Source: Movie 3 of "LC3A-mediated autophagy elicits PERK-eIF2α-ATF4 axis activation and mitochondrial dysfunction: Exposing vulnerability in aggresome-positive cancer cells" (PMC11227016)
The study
The authors use tetracycline to switch on LC3A, an autophagy protein, in CCHE-45 human choroid plexus carcinoma cells. These cells normally lack LC3A and contain aggresomes (misfolded proteins enclosed by a vimentin cage). They ask how LC3A affects the cells and their protein quality control.

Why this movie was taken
It accompanies the test of autophagy flux, in which LC3A expression is induced and the lysosomal inhibitor chloroquine is added (50 µM in the methods). Green is GFP-LC3A, a tagged protein that can be diffuse or gather in puncta (taken as autophagosomes); grey appears to be transmitted light. Single panel, live confocal imaging. The printed clock runs from 0.00 to 44.02 min in the usable frames; the real interval is not stated elsewhere. Scale bar 20 µm. The caption says only "Movie 3", so the treatment is inferred from where the text cites it; when chloroquine was added relative to the first frame is not stated.

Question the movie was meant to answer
How do the cells and their GFP-LC3A signal behave over time when LC3A is expressed and lysosomal degradation is blocked?

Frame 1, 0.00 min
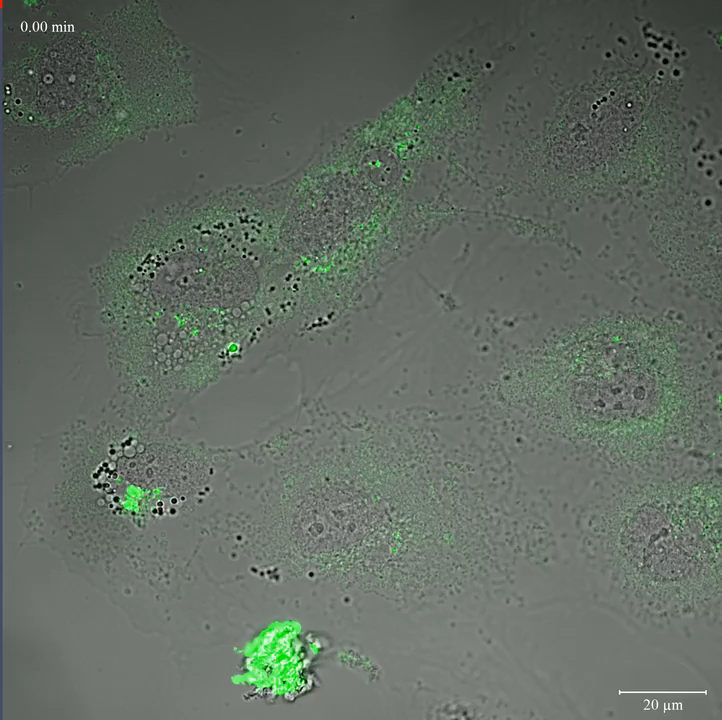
These choroid plexus carcinoma cells have been made to express LC3A, which they normally lack. In autophagy generally, soluble LC3 is coupled to a lipid on forming autophagosome membranes. The autophagosomes enclose protein aggregates or worn organelles and fuse with lysosomes, where the cargo and the LC3 trapped inside are degraded. Chloroquine disrupts lysosomal acidity and autophagosome-lysosome fusion, so if autophagosomes keep forming, GFP-LC3A puncta should accumulate. The block may be partial: in earlier work on fixed CCHE-45 cells, chloroquine did not fully stop fusion of LC3B autophagosomes with lysosomes (PMC5556083).

At the start most cells are well spread, with intact nuclei and distinct nucleoli. Their GFP-LC3A is mainly diffuse or finely granular in the cytoplasm, with clusters of puncta beside some nuclei, and its level differs from cell to cell, so induction or retention is uneven. One cell instead holds a dense LC3A mass about 9 µm across against its nucleus. That is larger than the 2–3 µm aggresomes seen in this line by electron microscopy, around which LC3A structures gathered (PMC5556083). It is therefore probably a vesicle cluster, perhaps surrounding an aggresome, though no vimentin or lysosome marker shows this. That cell and another near it contain clear vacuoles, which fit chloroquine-swollen lysosomes but do not prove the drug is already acting. The dark, round granules are probably lipid droplets or dense lysosomes. The compact, intensely fluorescent body lacks a recognisable nucleus or spread cytoplasm and is probably a dead cell, whose signal may include autofluorescence.

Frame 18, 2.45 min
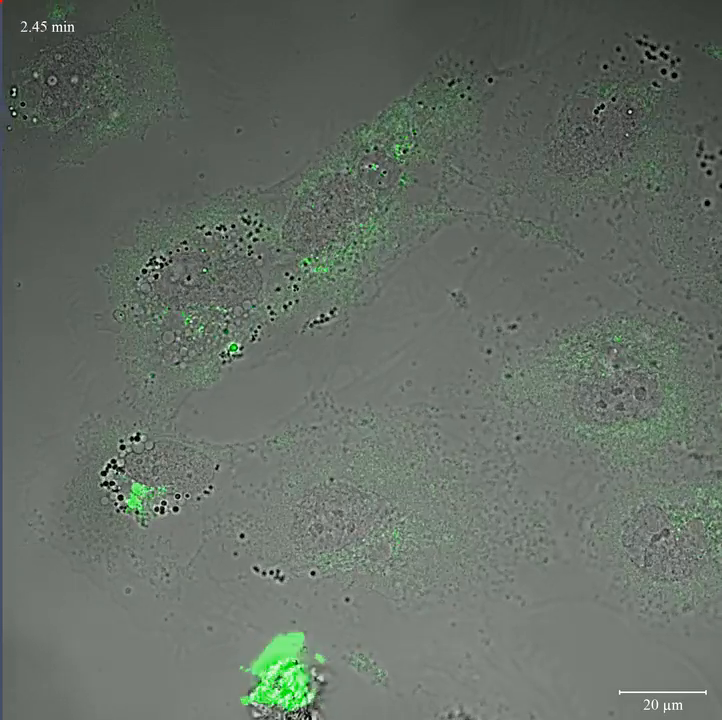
The cells show no build-up of autophagosomes over these two and a half minutes. LC3A stays mostly diffuse or finely granular, and the puncta beside the nuclei become harder to distinguish instead of multiplying. That is unsurprising. Even with lysosomal clearance blocked, accumulation depends on new autophagosomes forming, which generally takes about ten minutes each. An absence of new puncta this early therefore says little about flux.

The dense LC3A mass keeps its compact shape against the nucleus, as expected of a stable aggregate or a tightly gathered vesicle cluster rather than a passing group of puncta. The clear vacuoles beside it drop out of view and return, so a focus change explains that better than vacuole turnover. The diffuse LC3A fades by roughly 10–15% in most cells and by more in the vacuolated one, and it does not recover when the vacuoles come back. Bleaching, or recording quality, could therefore contribute as well as focus, and the dimming cannot be read as LC3A degradation.

The probable dead cell shifts away from its neighbours and gains a smooth, bright area on one side, perhaps loose debris turning or spreading. Its signal should not be read as autophagy.

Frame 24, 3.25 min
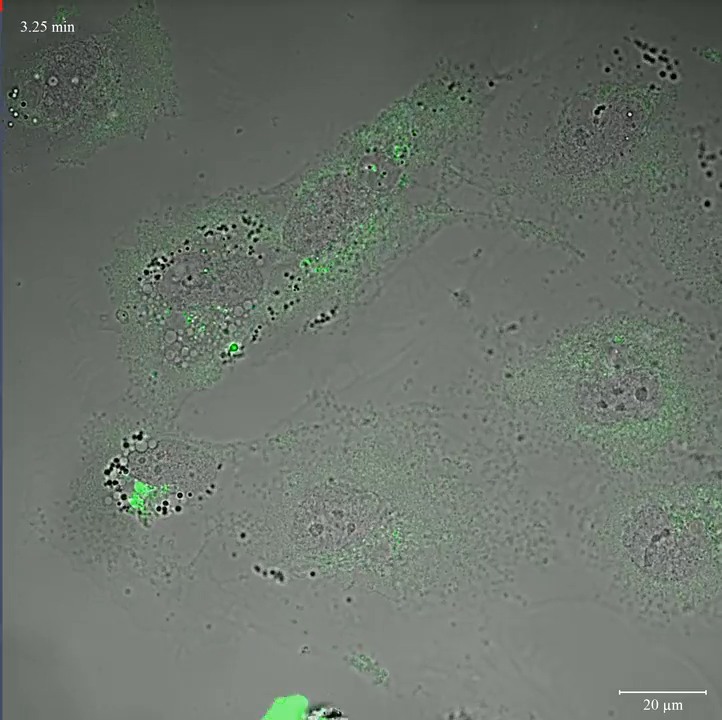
The living cells still show no convincing increase in LC3A puncta; in less than a minute, few new autophagosomes could be expected even if flux were high. The dense LC3A mass remains against its nucleus, with the surrounding vacuoles and dark granules holding nearly the same arrangement. That persistence fits a confined aggregate or a tightly clustered vesicle pool, without telling them apart. The small dark granules over the nucleus of another cell draw closer together, probably through short-range organelle movement, although a slight focus shift could contribute. The same shift could explain why vacuoles and nucleoli look sharper here and there.

The probable dead cell moves roughly 15 µm and is now mostly out of view, while its neighbours stay in place. That is far faster than these spread cells would be expected to crawl, so it is probably detached and drifting in the medium. Its departure removes much of the fluorescence from view, but this is not LC3A degradation.

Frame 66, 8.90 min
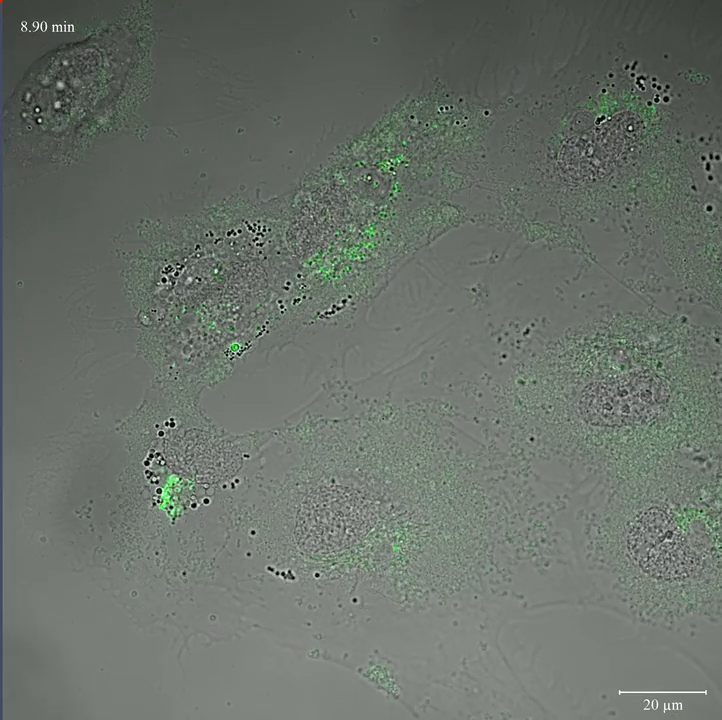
The elongated cell holds many separate LC3A puncta beside its nucleus, consistent with a sizeable autophagosome or undegraded autolysosome pool. They sharpen abruptly near 5.7 min, when nucleoli and vacuole outlines change across the field. This suggests a focal-plane shift exposed existing vesicles. After the jump the puncta do not keep rising but become somewhat fewer, so blocked flux is not shown. The isolated body beside a dark granule cluster is clearer as a ring about 2.5 µm wide; an LC3A-coated vesicle could look like this, but so could a dense, autofluorescent particle.

The dense juxtanuclear mass also resolves into smaller granules, favouring clustered vesicles over one solid LC3A aggregate, though they could surround an aggresome. The nucleus, mass and granules of that cell move together about 6.5 µm toward neighbouring cells, mostly after 6.5 min and speeding up to about 2 µm/min. The mass is therefore carried with the cell body, probably by actomyosin-driven movement. The outermost cell in the corner also draws in its margin and looks thicker, suggesting retraction, although its apparent LC3A dimming may be focal.

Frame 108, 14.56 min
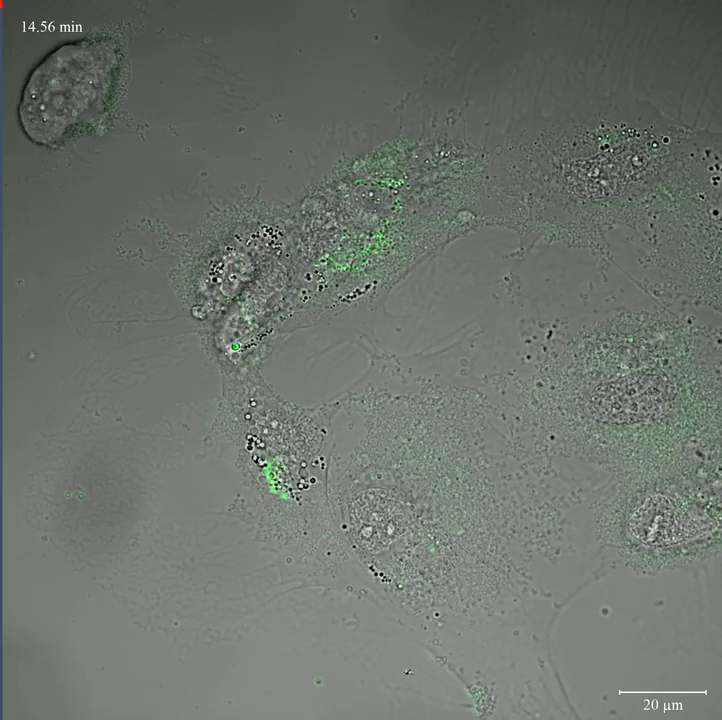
Several cells are now losing their spread shape, probably because actomyosin contraction is outpacing adhesion to the substrate. The corner cell rounds up, and the vacuolated cell draws in its outer margin and thickens, leaving threads and fragments where it was attached. The cell with the dense LC3A mass is pulled about 24 µm inward, with nearly half of that after 12.95 min. Material stuck to the substrate stays put, ruling out stage drift. Chloroquine stress, LC3A expression or light damage could each cause this retraction. It does not by itself show death: nuclei remain recognisable.

The LC3A mass travels beside its nucleus but becomes narrower and patchier, fitting a deformable vesicle cluster, while the ring-shaped LC3A structure holds nearly still as its cell contracts around it. The elongated cell keeps its juxtanuclear puncta without a clear increase. The broad lower cell retains few visible puncta, but thickening may have carried others out of focus, so LC3A turnover remains unresolved.

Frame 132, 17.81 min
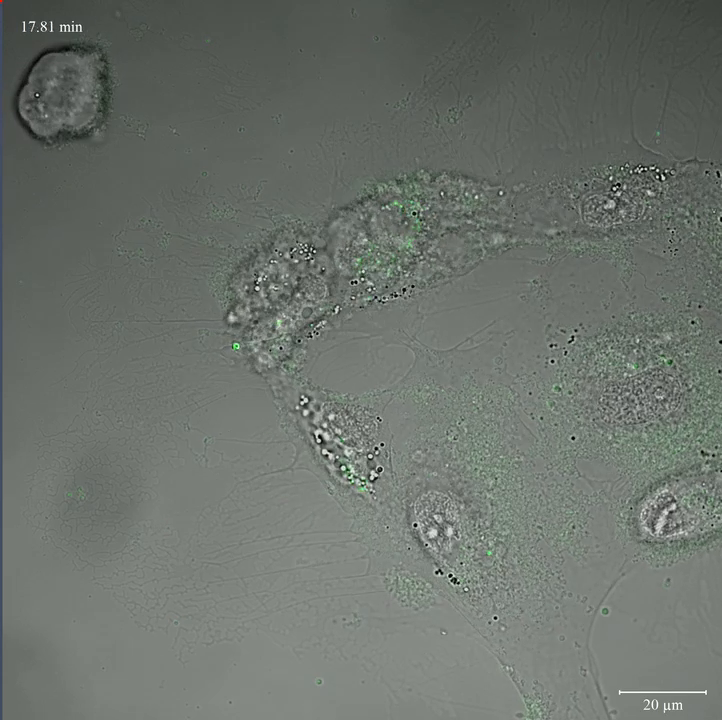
The retraction has spread to most cells in view, which round up and thicken, probably as actomyosin tension overcomes adhesion. The nuclei of the broad lower cell and of the cell with the LC3A mass slide about 13 µm inward at a fairly steady pace, as if those cells were shortening rather than crawling. Branched retraction fibres and granular membrane patches remain where their edges were anchored. The corner cell becomes compact and lobed, suggesting blebbing, and its nucleus can no longer be made out. That could precede detachment or death, but shows neither.

The juxtanuclear LC3A thins to scattered puncta in the mass-bearing cell and dims in the elongated one. The drop begins between 15.4 and 16.2 min, just as many dark granules turn bright, so a focal shift is likelier than degradation.

The ring-shaped LC3A structure now lies outside the retracted cell, fixed in place, so my earlier reading as a vesicle inside that cell was probably wrong; it is more likely substrate-bound debris or a shed remnant.

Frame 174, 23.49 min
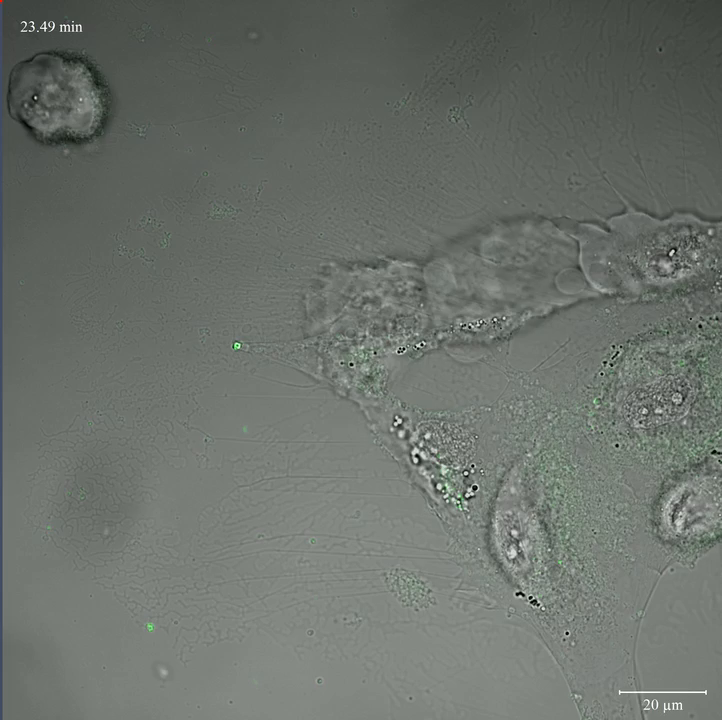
Contraction is now producing blebs as well as retraction. The compact corner cell pushes out a clear, rounded bleb by 20.25 min. By 23.49 min the notch beside it has closed and its outline has broadened into a low, partly textured bulge along the flank, as if the bleb has spread sideways while cytoplasm begins to enter it; it has not simply retracted. Smaller clear bulges form on the shortening upper cells. Actomyosin pressure probably forces fluid cytoplasm out where membrane peels from the cortex. This supports high cortical tension but does not by itself show apoptosis.

Nuclei of the mass-bearing and broad lower cells slide inward another 20 µm or so, near 4 µm/min as before, while the cells farther inside move only about 5 µm. The retreating edge leaves taut, parallel fibres, one leading to the stationary ring-shaped LC3A structure, which fits a shed remnant at an old attachment site.

The juxtanuclear LC3A mass brightens when nearby granules turn dark and fades when they turn bright. Its return shows that the earlier thinning was largely focal. The recovery is partial, to a smaller and weaker mass than before the cell rounded up, which thickening and bleaching could explain. The LC3A pool persists, without growth.

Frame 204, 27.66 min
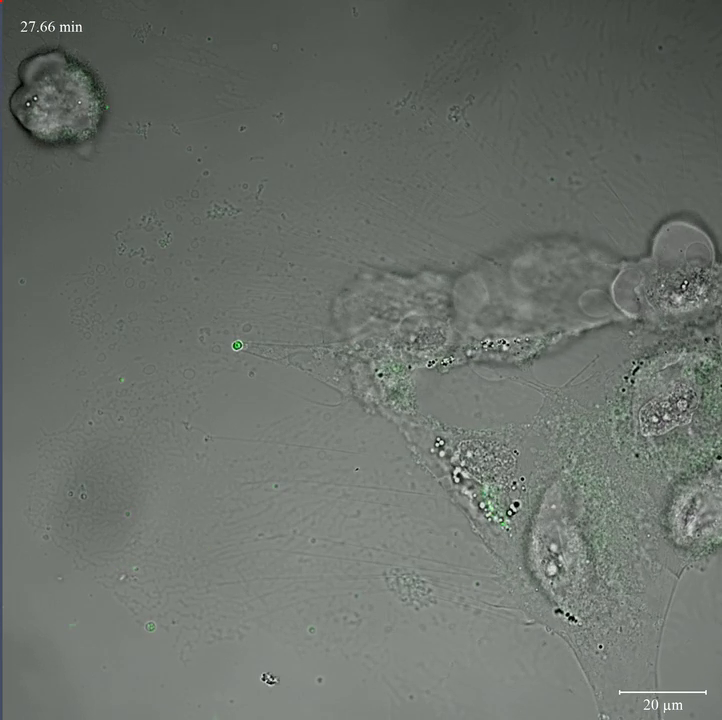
Contraction continues, but blebbing now dominates at the upper edge. One upper cell pushes out a clear bulge by 25.15 min that swells within a minute into a smooth dome about 15 µm wide and is still there at the end. Cortical tension is probably driving organelle-poor cytoplasm through a local break in membrane-cortex attachment. On the corner cell the broad clear bulge draws in on one side and is left as a rounded lobe, so its blebbing is still changing. Nuclei of the mass-bearing and broad lower cells slide another 7–11 µm inward, at roughly 2–2.5 µm/min, slower than before; tension may be easing, or neighbouring cells may resist.

A brief focal shift at 25.15 min reveals the juxtanuclear LC3A as a bright, compact mass, and intact nuclear outlines in thickened cells. Retraction has therefore not broken up these nuclei. Even in this clear view the mass measures about 9 by 5 µm, against roughly 10 by 8 µm at the start. Its narrowing is therefore probably real: the cluster is deforming as its cell is drawn out. It looks patchy again once focus returns. Its core may be an aggresome or packed vesicles; net accumulation is not seen.

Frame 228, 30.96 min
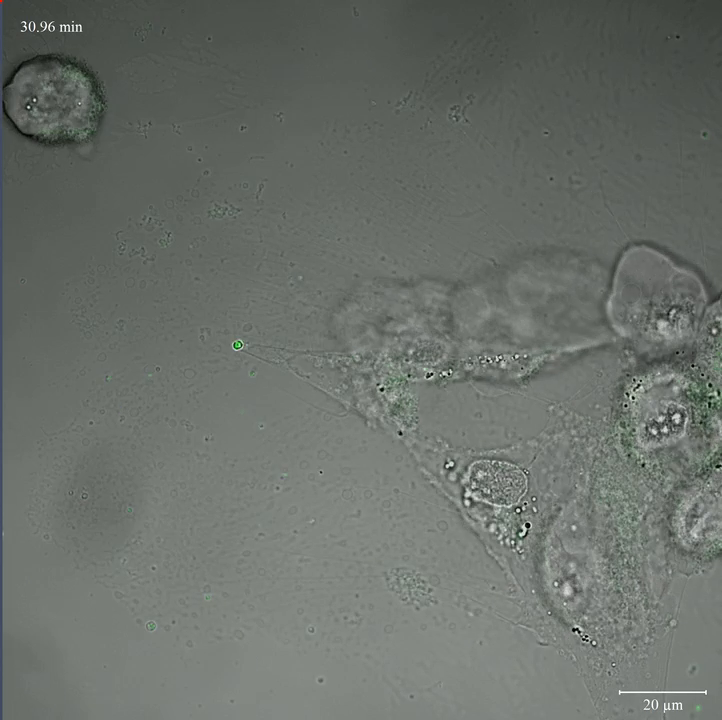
Cortical failure is now the most obvious change in the upper blebbing cell. Its clear dome and side bulge stay separate until about 30.1 min, then share one lobed outline roughly 20 µm wide by 30.96 min, with granular cytoplasm still confined to the base. Bleb membrane elsewhere usually regains an actomyosin cortex and retracts within a minute or two. A dome lasting over five minutes suggests that reassembly is impaired here, perhaps through energy loss or membrane injury, though death is not shown. The corner cell differs: its lobes disappear into a smooth, granular outline, so its blebs have retracted or filled, which suggests its cortex can still recover.

The nuclei of the mass-bearing and broad lower cells slide another 5–6 µm inward, now below 2 µm/min, so contraction keeps slowing.

The juxtanuclear LC3A fades at 29.28 min, returns at 30.13 min and fades again as the nuclear rim sharpens. This is focal again: the pool persists, with neither clearance nor accumulation demonstrated.

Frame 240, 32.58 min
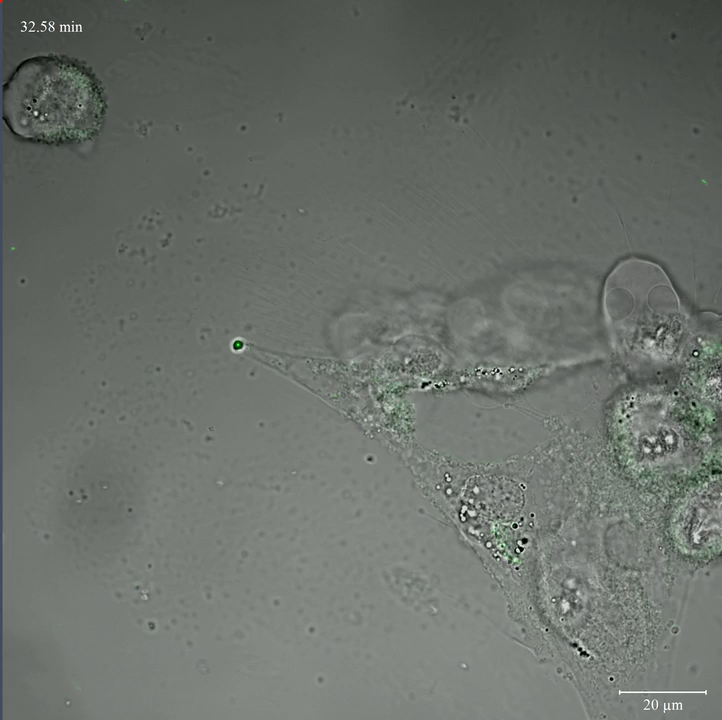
The upper blebbing cell loses its side bulge while its dome persists. One flank draws in steadily, so the clear region narrows from about 22 to 17.5 µm without becoming shorter. Partial cortical contraction or rotation of the cell could do this, so my earlier suggestion of impaired cortex reassembly may have been too strong. Two smooth circles about 7 µm wide become distinct inside the dome outline; they may be vacuoles or smaller blebs above or below it. They were faint before, so focus contributes. Their timing does not show chloroquine-driven swelling. The corner cell meanwhile pushes a clear bleb out past the field edge by 31.76 min, so its membrane is lifting from the cortex again.

The connected cells shift together by about 4–5 µm, somewhat more after 31.76 min, while the LC3A-bearing remnant and substrate patches stay still. Nuclei and granules of neighbouring cells move alike, suggesting tension transmitted through cell contacts. The motion now runs largely sideways relative to the line to the fixed remnant, as if the group has begun to swing about it.

LC3A puncta beside the oval nucleus disappear, then return among dark granules. A focal change explains this better than degradation and renewed formation, leaving flux unresolved.

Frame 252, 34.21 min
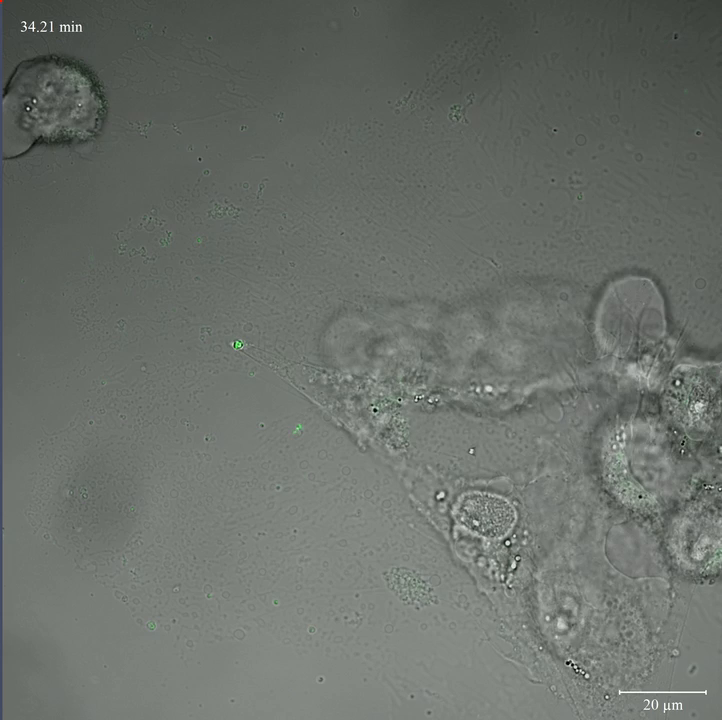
The retracting cells have left some of their LC3A behind. When focus drops to the substrate after 33.39 min, the stationary membrane patches show faint GFP-LC3A specks, though autofluorescence could contribute. The remnant at the fibre tip remains one compact, light-bending body about 2.5 µm wide; its brighter interior points appear only with the focus change and do not show separate vesicles. These specks look like newly revealed material and not new autophagosomes. The same shift sharpens the oval nucleus, whose rim looks intact, and hides the juxtanuclear LC3A, so that loss is not clearance.

Blebbing continues. A clear bulge between the broad lower cell and its rounded neighbour widens from about 9 to 15 µm; it was already larger before the focus change, so some growth is probably real. The corner cell's clear bleb shifts along its flank and bulges beyond the field edge. The upper dome persists. Its base moves about 6 µm and the connected nuclei about 4 µm, shared fairly evenly between the two steps, while the remnants stay fixed. Tension therefore still moves the group as a unit.

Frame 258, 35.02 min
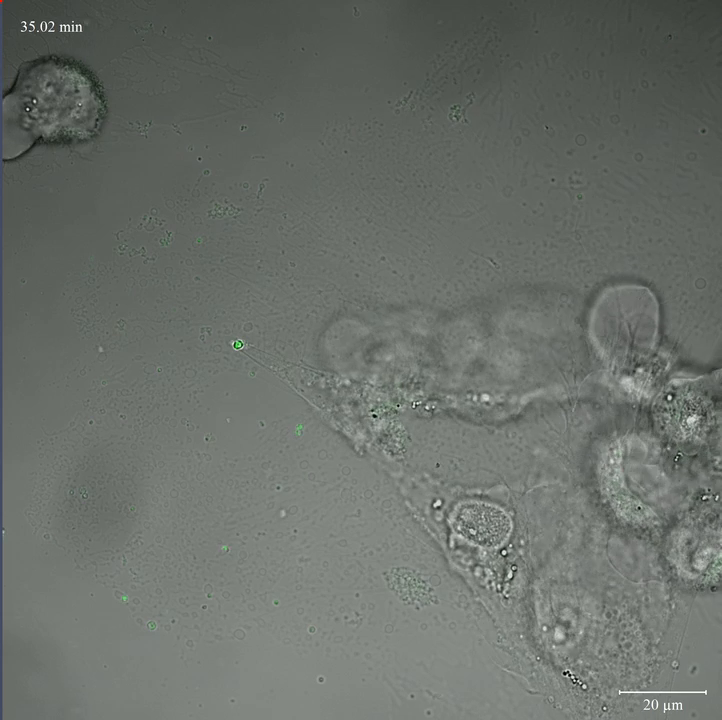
The connected cells are still moving as a unit. In 0.8 min the oval nucleus moves about 2 µm, the upper dome about 3 µm and the granules of the rounded neighbour nearly 4 µm, all the same way, while the substrate remnants and the separate corner cell stay put. Material nearer the fibre tip moves less, about 1.5 µm. Motion that grows with distance from the fixed tip and runs mostly across the line to it is expected of a group swinging around an anchored end. Actomyosin tension transmitted through cell contacts probably drives this.

The upper dome keeps its size and rides along, so its membrane is neither expanding nor collapsing now. The clear bulge beside the broad lower cell looks shorter and paler. Its far edge barely moves as the rounded neighbour advances over it, so overlap is as likely as bleb retraction.

Fine-grained LC3A persists in that neighbour's crescent of cytoplasm without clear accumulation. Two LC3A-positive specks appear outside the cells, probably drifting debris or settling fragments, so they say nothing about flux.

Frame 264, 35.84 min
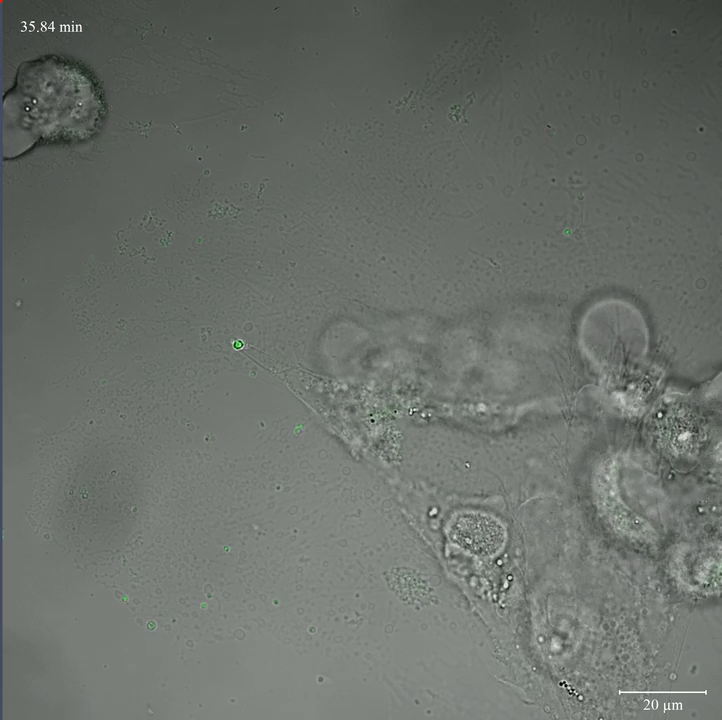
The connected cells keep moving together, but unequally: granules in the upper blebbing cell and its rounded neighbour shift about 4–4.5 µm in 0.8 min, the oval nucleus a little over 2 µm, and material near the fibre tip only 1–2 µm. Most of this motion again runs across the line to the fixed LC3A-bearing remnant, with a smaller inward part in the upper cells, as if the group were swinging around that anchor as well as compacting. Tension toward other attachments, transmitted through cell contacts, probably drives this.

The upper dome becomes rounder without clear enlargement, so its membrane still holds pressure. The bulge beside the broad lower cell is no longer distinct. Some dark granules turn bright nearby, so focus, overlap or retraction could each explain that.

The juxtanuclear LC3A fades with this focal change, while fine-grained signal persists in the crescent-shaped neighbour; neither clearance nor accumulation is shown.

